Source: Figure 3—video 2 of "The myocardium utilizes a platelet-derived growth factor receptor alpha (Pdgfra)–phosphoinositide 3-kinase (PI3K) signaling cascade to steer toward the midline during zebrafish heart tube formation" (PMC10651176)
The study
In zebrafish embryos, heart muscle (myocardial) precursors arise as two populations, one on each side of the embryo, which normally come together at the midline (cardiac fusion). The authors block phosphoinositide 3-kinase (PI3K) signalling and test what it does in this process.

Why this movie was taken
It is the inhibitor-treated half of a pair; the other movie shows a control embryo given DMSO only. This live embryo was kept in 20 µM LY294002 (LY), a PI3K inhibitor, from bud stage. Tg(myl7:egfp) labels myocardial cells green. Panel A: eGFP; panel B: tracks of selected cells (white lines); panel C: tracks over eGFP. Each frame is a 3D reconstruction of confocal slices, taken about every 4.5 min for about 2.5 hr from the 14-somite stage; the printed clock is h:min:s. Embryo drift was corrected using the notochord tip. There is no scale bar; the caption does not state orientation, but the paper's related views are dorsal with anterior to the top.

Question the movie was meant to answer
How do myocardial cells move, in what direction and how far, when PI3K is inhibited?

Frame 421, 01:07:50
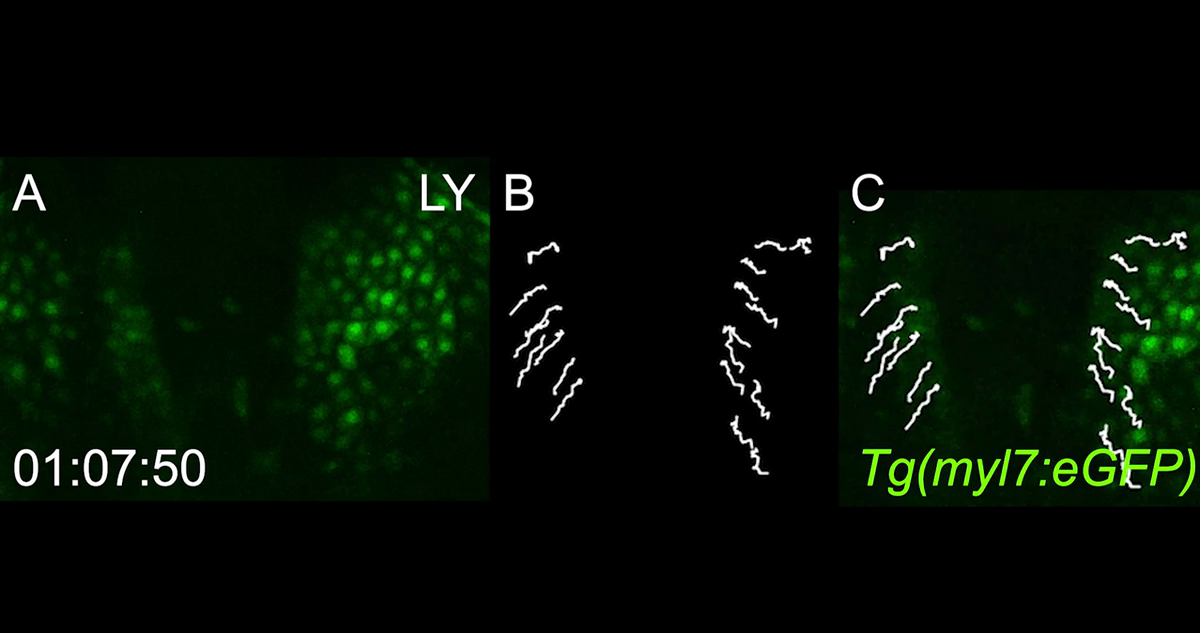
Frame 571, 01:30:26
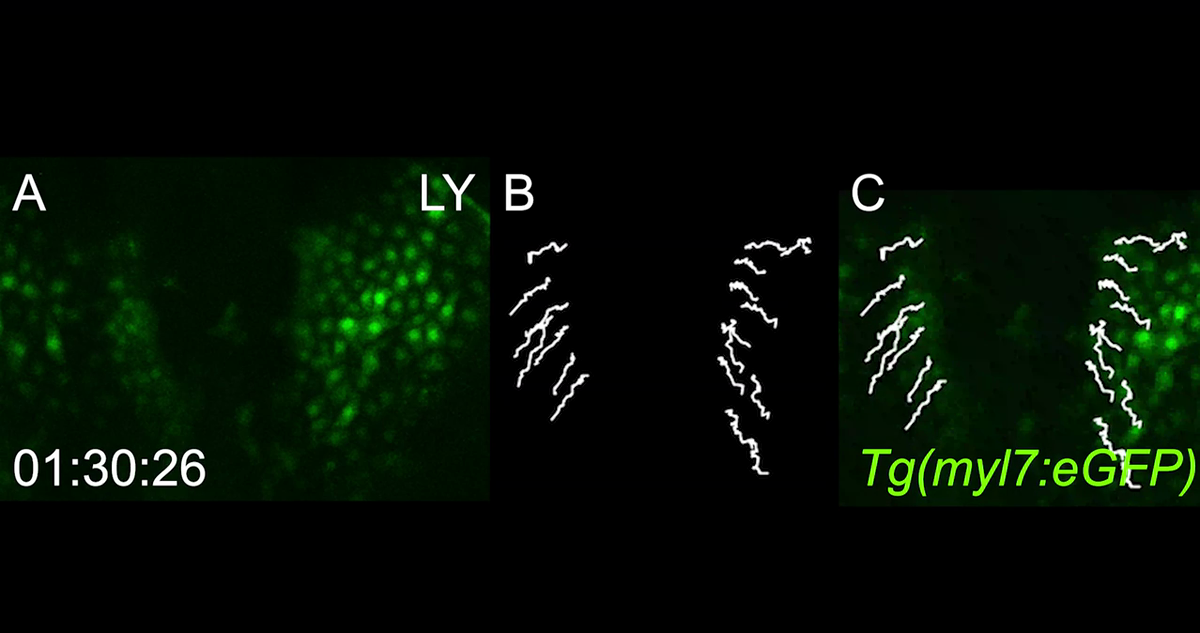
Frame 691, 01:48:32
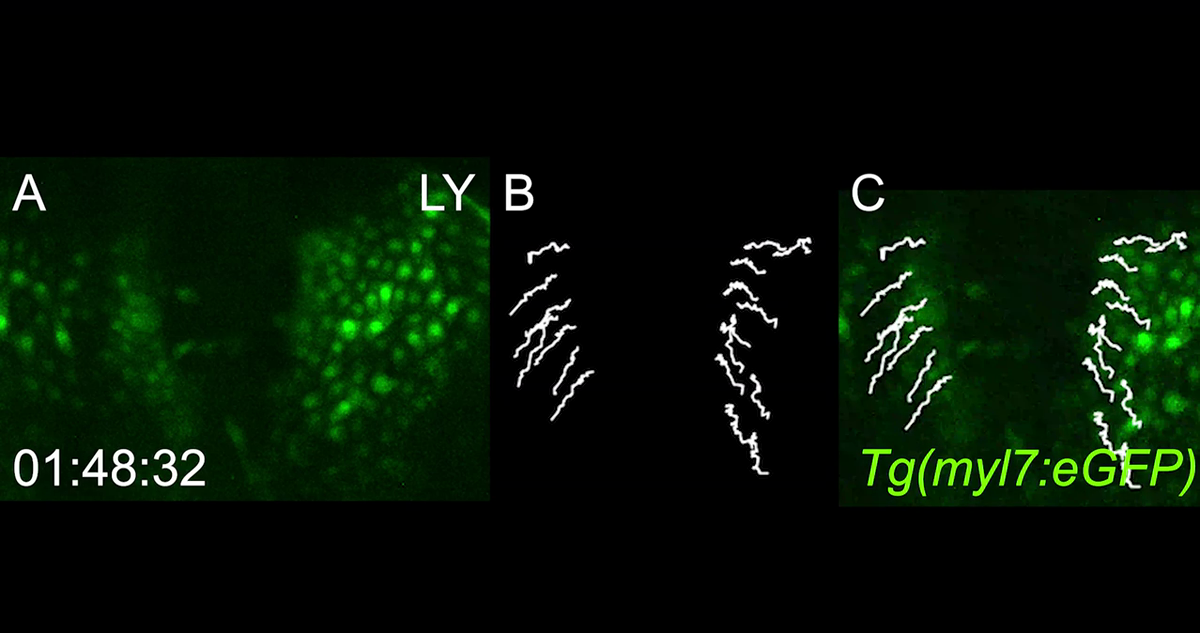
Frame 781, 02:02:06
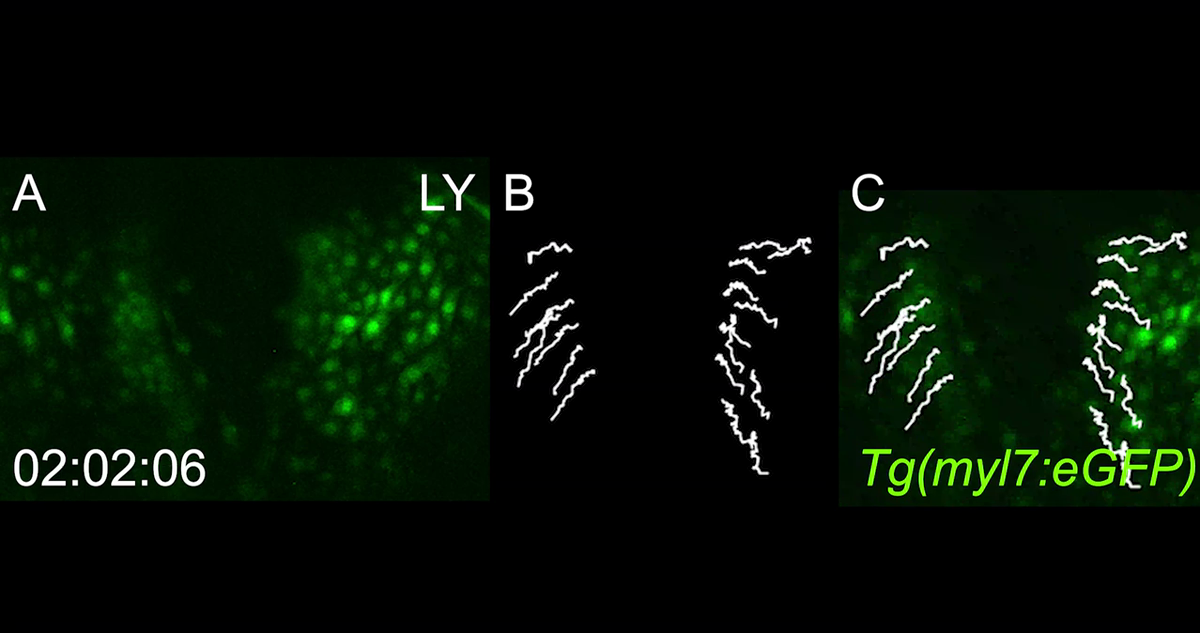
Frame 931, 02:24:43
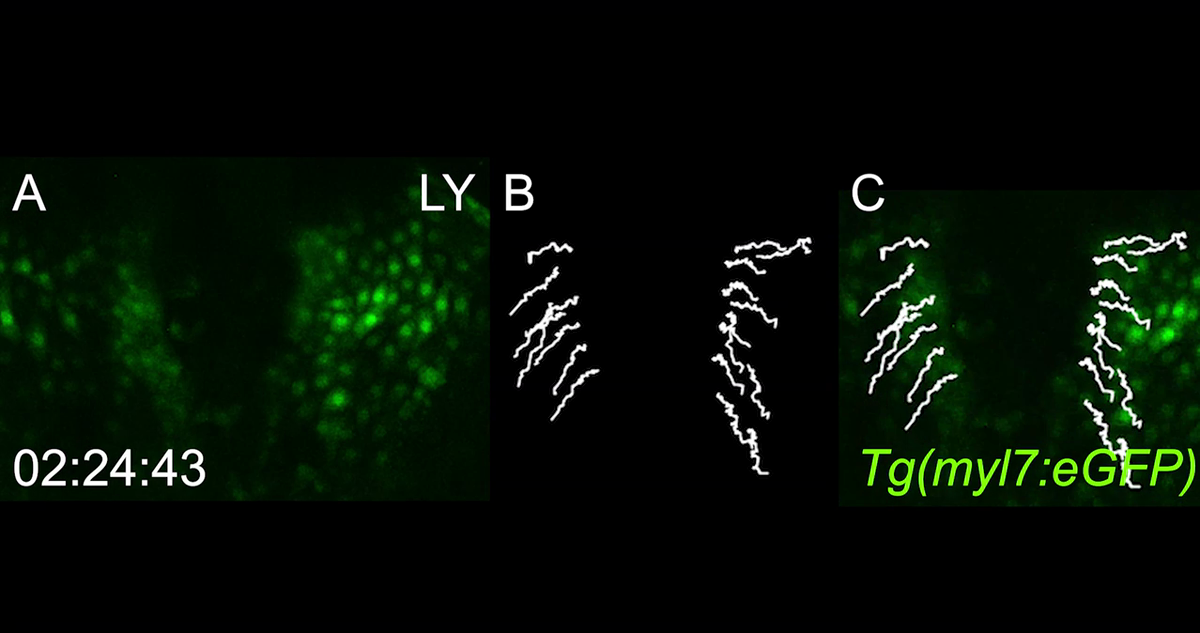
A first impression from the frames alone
One bright, shape-changing labelled cell travels away from the midline past slower neighbours. Seen: from about 01:07 a bright cell changes between oval, star-like, elongated and compact forms. It shifts posteriorly and laterally while nearby tracked cells creep anteriorly and medially. After about 01:57 it overlaps a fainter cell, so its identity is less secure. Inference: under LY at least one labelled cell can move quickly, so the drug is not a general block to motility. It may be a myeloid or other non-myocardial cell, which is known to occur with this reporter, or a myocardial cell that has lost its place. It crosses a label-poor notch, so it may lie above or below the sheet.

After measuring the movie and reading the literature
A fast loner crosses the stalled heart sheet
In one zebrafish embryo treated with a PI3K blocker, one glowing, shape-changing cell zigzags outward through the slow heart-muscle sheet about three to five times faster than its neighbours; what kind of cell it is, and whether the drug matters, is untested, and an untreated embryo also has one fast glowing cell, though at the midline.

What this cell is cannot be tested here: the movie is a projection, with no depth and no lineage marker, and there is one embryo per treatment. What can be tested is the movement, and it is real.

Heart-muscle precursors normally move as a joined sheet. In this PI3K-inhibited embryo the right-hand sheet creeps anteriorly and medially, but one bright cell does not. I followed it through 21 time points, frames 391-991. It travels 204 px and ends 117 px from its start, almost all away from the midline. Its mean step is 10.2 px per 4.5 min, against 1.9-3.7 px for 28 of 28 linked sheet cells. With local sheet motion subtracted, 18 of 20 steps beat the neighbours' 95th percentile. The linking allowed only steps under 9 px, so it could not have found another fast cell; colour overlays without that limit show none in the right sheet. 

Several measurements complicate the first account. The cell does not head steadily posteriorly but zigzags; 2 of 20 steps are medial and 2 are no faster than neighbours. It is visible before the stated start. Identity is good to about frame 751, less so where it overlaps a fainter patch in 781-901.

The same embryo contains several other labelled, shape-changing cells in the midline gap. The DMSO embryo has one that stretches to aspect ratio 4.5 and moves from the midline toward the right sheet in four steps of about 10-27 px, although part of this is elongation. Fast labelled cells can therefore occur without the inhibitor. The simplest reading, inferred, is a migratory cell outside the epithelial sheet, perhaps myeloid or endocardial. Against it, no DMSO cell crossed the lateral sheet (0 of 1 embryo), and this cell is brighter than the midline ones. A misplaced myocardial cell remains possible, but the paper describes LY cells as coherent and slower, and a rough 2.5 µm/min lies above its plotted LY speeds.

That LY does not stop every labelled cell holds for this one cell, and is unsurprising: the paper reports slower, misdirected movement with protrusions at a similar rate.

The paper neither mentions nor tracks the cell; it tracked the two most medial columns, and Fig 3 and its supplements leave it unmarked. The nearest paper I opened, PMC5298878, shows many cardiomyocytes moving outward in pdgfra mutants, not a solitary fast cell. I could not confirm in print that this reporter labels myeloid cells. Depth in the original stacks, with myeloid and endocardial markers in several embryos of each treatment, would settle it.

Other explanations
1. A myocardial cell that has lost its place (about 15%). For: signal like the sheet's, possible start at the sheet's medial edge, protrusions in all directions under LY, and no lateral wanderer in the one DMSO embryo. Against: the paper calls LY cells coherent, coordinated and slower, while this cell outpaces 28 of 28 linked neighbours; other free labelled cells exist in both embryos. 
2. Several cells appearing in succession (about 10%). For: projection, and overlap with a faint patch in 781-901. Against: frames 391-751 show one object with no second bright candidate. 
3. Registration, compression or display artefact (under 3%). Neighbours are stable to within a few px. 
4. A drug-induced class of motile cell: not testable with 1 LY against 1 DMSO embryo. The LY gap stays open longer, so midline wanderers stay visible longer there. This overlaps with rivals 1 and the main reading and is not given its own share.

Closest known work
Nearest opened: PMC5298878 (by keywords). In pdgfra (ref) mutants over half of tracked cardiomyocytes show no medial movement and many move away from the midline. Same: outward movement with a failed midline cue. Differs: a large share of the sheet's own cells, a genetic mutant, not one fast shape-changing loner. Left as new: only the description of this one solitary cell. 
PMC10651176 (opened): same movie; reports slow collective movement only. 
PMC10560569 (by keywords): wnt9 mutants with myl7:EGFP; no passage on free labelled cells found. 
PMC5343978 (by keywords): vegfaa and cardiac fusion; nothing on such cells. 
From general knowledge, not opened: myeloid and endocardial precursors leave the anterior lateral mesoderm beside the heart field and migrate at these stages. The first reader's statement that this reporter labels myeloid cells was not confirmed in any paper I read (searches 24-26, 29, 30, 36).

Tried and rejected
Not possible here: depth, lineage marker, more embryos. Drift: rejected, sheet registration shifts are small. Held frames: each time point is held for 30 frames, so only 34 were used. Drug specificity: not supported, because the DMSO embryo also has a fast shape-changing labelled cell, though not in the lateral sheet. A lateral wanderer in DMSO was sought with three-time colour overlays: 0 seen, while the same overlays show the LY cell clearly, so the absence counts for one embryo with incomplete lateral coverage. Neighbour linking has a 9 px limit and so cannot by itself exclude other fast cells. The midline blob detector picks up sheet edges once they converge, so its counts were not used to compare treatments. The scale is a rough by-eye estimate, and equal px scale in the DMSO movie is assumed.

